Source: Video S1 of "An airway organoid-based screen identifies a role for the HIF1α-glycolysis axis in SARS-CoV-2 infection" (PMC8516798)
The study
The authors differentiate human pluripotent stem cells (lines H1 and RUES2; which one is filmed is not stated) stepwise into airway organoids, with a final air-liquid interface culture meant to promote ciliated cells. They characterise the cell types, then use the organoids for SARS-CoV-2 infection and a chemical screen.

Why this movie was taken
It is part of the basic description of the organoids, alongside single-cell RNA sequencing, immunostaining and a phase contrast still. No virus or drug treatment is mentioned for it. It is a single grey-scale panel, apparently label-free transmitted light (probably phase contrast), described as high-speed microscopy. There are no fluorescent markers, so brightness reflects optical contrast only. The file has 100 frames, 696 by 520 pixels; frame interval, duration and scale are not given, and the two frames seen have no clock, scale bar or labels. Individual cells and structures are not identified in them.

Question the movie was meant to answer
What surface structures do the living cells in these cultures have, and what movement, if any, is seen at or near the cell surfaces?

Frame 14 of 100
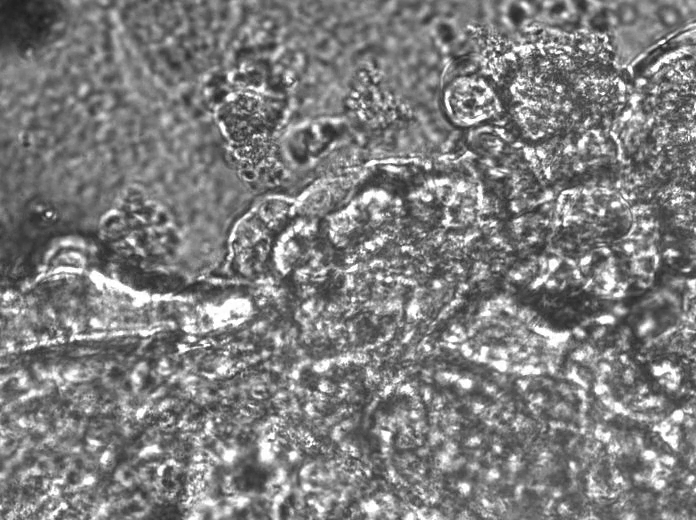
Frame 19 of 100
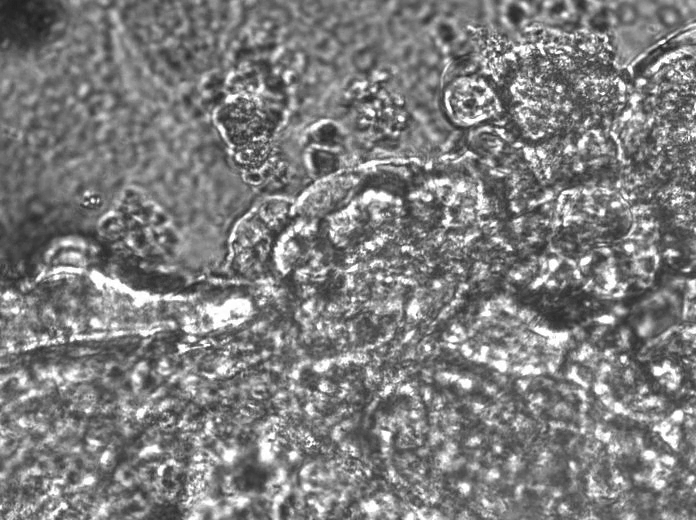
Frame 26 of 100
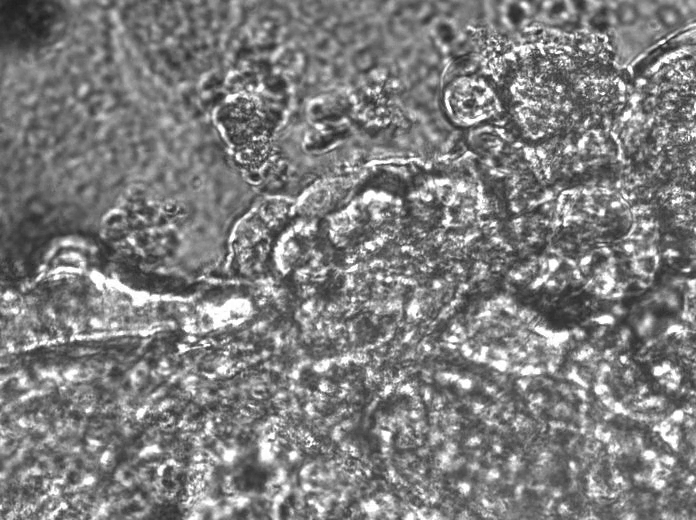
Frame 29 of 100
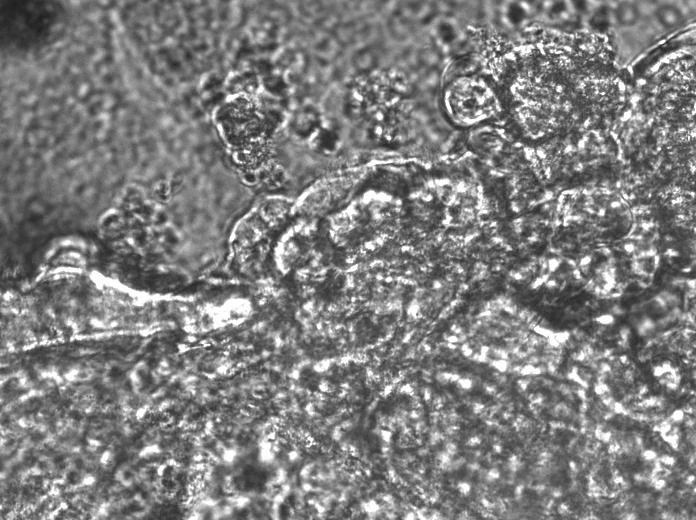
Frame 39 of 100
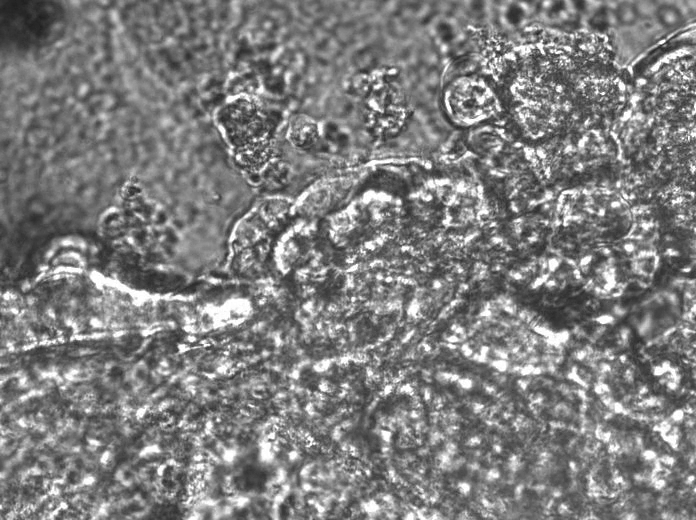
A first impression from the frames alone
Particles recirculate in a closed eddy rather than being cleared. Seen: particles move in along the tissue, up beside the dome, back farther out and down again. A small body rounds the resting clump between about frames 25 and 48. A rounded body climbs the flank near frames 67-71 and again at 83-88, and descends onto the clump's tip near 80 and 100. Repeated ascent excludes settling alone. Established: airway cilia normally transport fluid along the surface. Inference: steady local pumping bent by dome and clump geometry keeps debris in place, which could lengthen contact of particles, perhaps including virus, with the same cells.

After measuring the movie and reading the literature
Debris circles in a whirl beside airway tissue
In one film of lab-grown airway tissue, four followed passes of loose debris all turned the same way in a small pocket beside the surface and two came full circle in view, while some material farther out drifted away, so the pocket stirs debris but is not sealed.

First, what cannot be tested: nobody stopped the beating, removed the clump, added timed beads or filmed a second field. Cause and retention time are therefore open.

The film shows a living airway organoid edge with a fluid pocket between a tissue dome and a clump of cells. The first reader saw particles recirculating there. In this one pocket, 4 of 4 followed passes turn counter-clockwise on screen, and 2 of 4 come full circle in view. A granular body circles 365 degrees in frames 25-48, ending 5 pixels from its start, with four frames linked by eye. A rounded body makes a small closed loop in frames 53-63, then climbs the dome flank, returns farther out and drops onto the clump tip by frame 80. A similar body repeats that large path in frames 83-100. Neither large pass closes in view, and whether they are one body is inferred.

Unwrapping the film around the pocket gives 9-12 degrees per frame, far beyond shuffled frames, with the main band constant in each third and about zero at five control sites. Drift is under half a pixel.

Several measurements qualify this. The two small loops lie by the clump and do not enclose the pocket centre, so the flow has no single fixed core. The outermost band shows no rotation. Image-correlation velocimetry gave a split sign in the pocket. A larger aggregate to the right turns weakly the other way. Outer streams leave to the left, and I did not count them.

So the eddy is real but semi-open and probably three-dimensional. Debris was followed for at most 27 frames without a break, and no body was shown to make two large turns, so 'rather than being cleared' is not established. Cilia are the likely driver: motion is fastest beside tissue, a hair-like fringe is visible, and the paper calls the film 'cilia beating'. Yet no beat was resolved in the margin. Dome and clump shape may bend the flow; a shallow chamber or misaligned cilia could do so too. No virus treatment is mentioned, so the virus point is speculation.

The paper uses the film only to show cilia; text passages, Figure 1 and Figure S1 show no flow. Cilia-driven circles are known on flat bronchial cultures and temporary trapping is predicted. What remains new is one side-on example at a bumpy organoid edge.

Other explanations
1) Return flow set by a shallow or closed chamber, still cilia-driven: for, broad slow leftward outer flow; against, tight local curvature; about 40%. 2) Differently oriented cilia on floor and dome: not excluded, about 15%. 3) Tethering of tracked bodies by mucus strands: against, the granular body came in from the left and bodies of several sizes share the sense; for, it hovers about frames 32-40 and 48-52 near the clump, and a transparent strand would not be visible; about 10%. 4) Settling, drift, stage motion: excluded by ascent, drift below 0.5 px and null controls. 5) Different particles each passing once: not excluded for the two large passes; excluded for loop (b), and for loop (a) if the hand link at 45-48 is right.

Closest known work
Nearest: PMC5799192 (opened, passages): beads circle on human bronchial cultures, driven by cilia, on domains from 10 um upward. Same: cilia-driven recirculation, possibly at few-cell scale (no scale here). Different: in the plane of a flat epithelium and tied to circular beat alignment. Left as new: only a side-on example beside a bumpy stem-cell organoid edge, n = 1 pocket. PMC12779159 (opened, passages): simulated ciliary patches trap particles temporarily in swirls before dispersal; a model without relief. PMC10503848 (opened, passages): mucociliary movement shapes SARS-CoV-2 foci; no side-on eddy. PMC5510807 (opened by keyword, no match for vortex or recirculation): nasal cells with beads, similar assay. PMC10818955 (abstract only): cavities collect particles in recirculation zones under crossflow, non-biological.

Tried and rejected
Ensemble PIV was dominated by static texture and gave no usable sign in the pocket. Automatic tracking failed at fast steps; the 53-80 and 64-80 winding values printed in a check come from an incomplete track lost at frame 69 and are replaced by a check. The resting clump does not spin (0 deg/frame); a nearby dark body spins about 14 deg/frame counter-clockwise and the right-hand aggregate weakly clockwise. Beat frequency not resolved. A sealed eddy, a single fixed centre, and retention for several turns were all rejected as not shown.

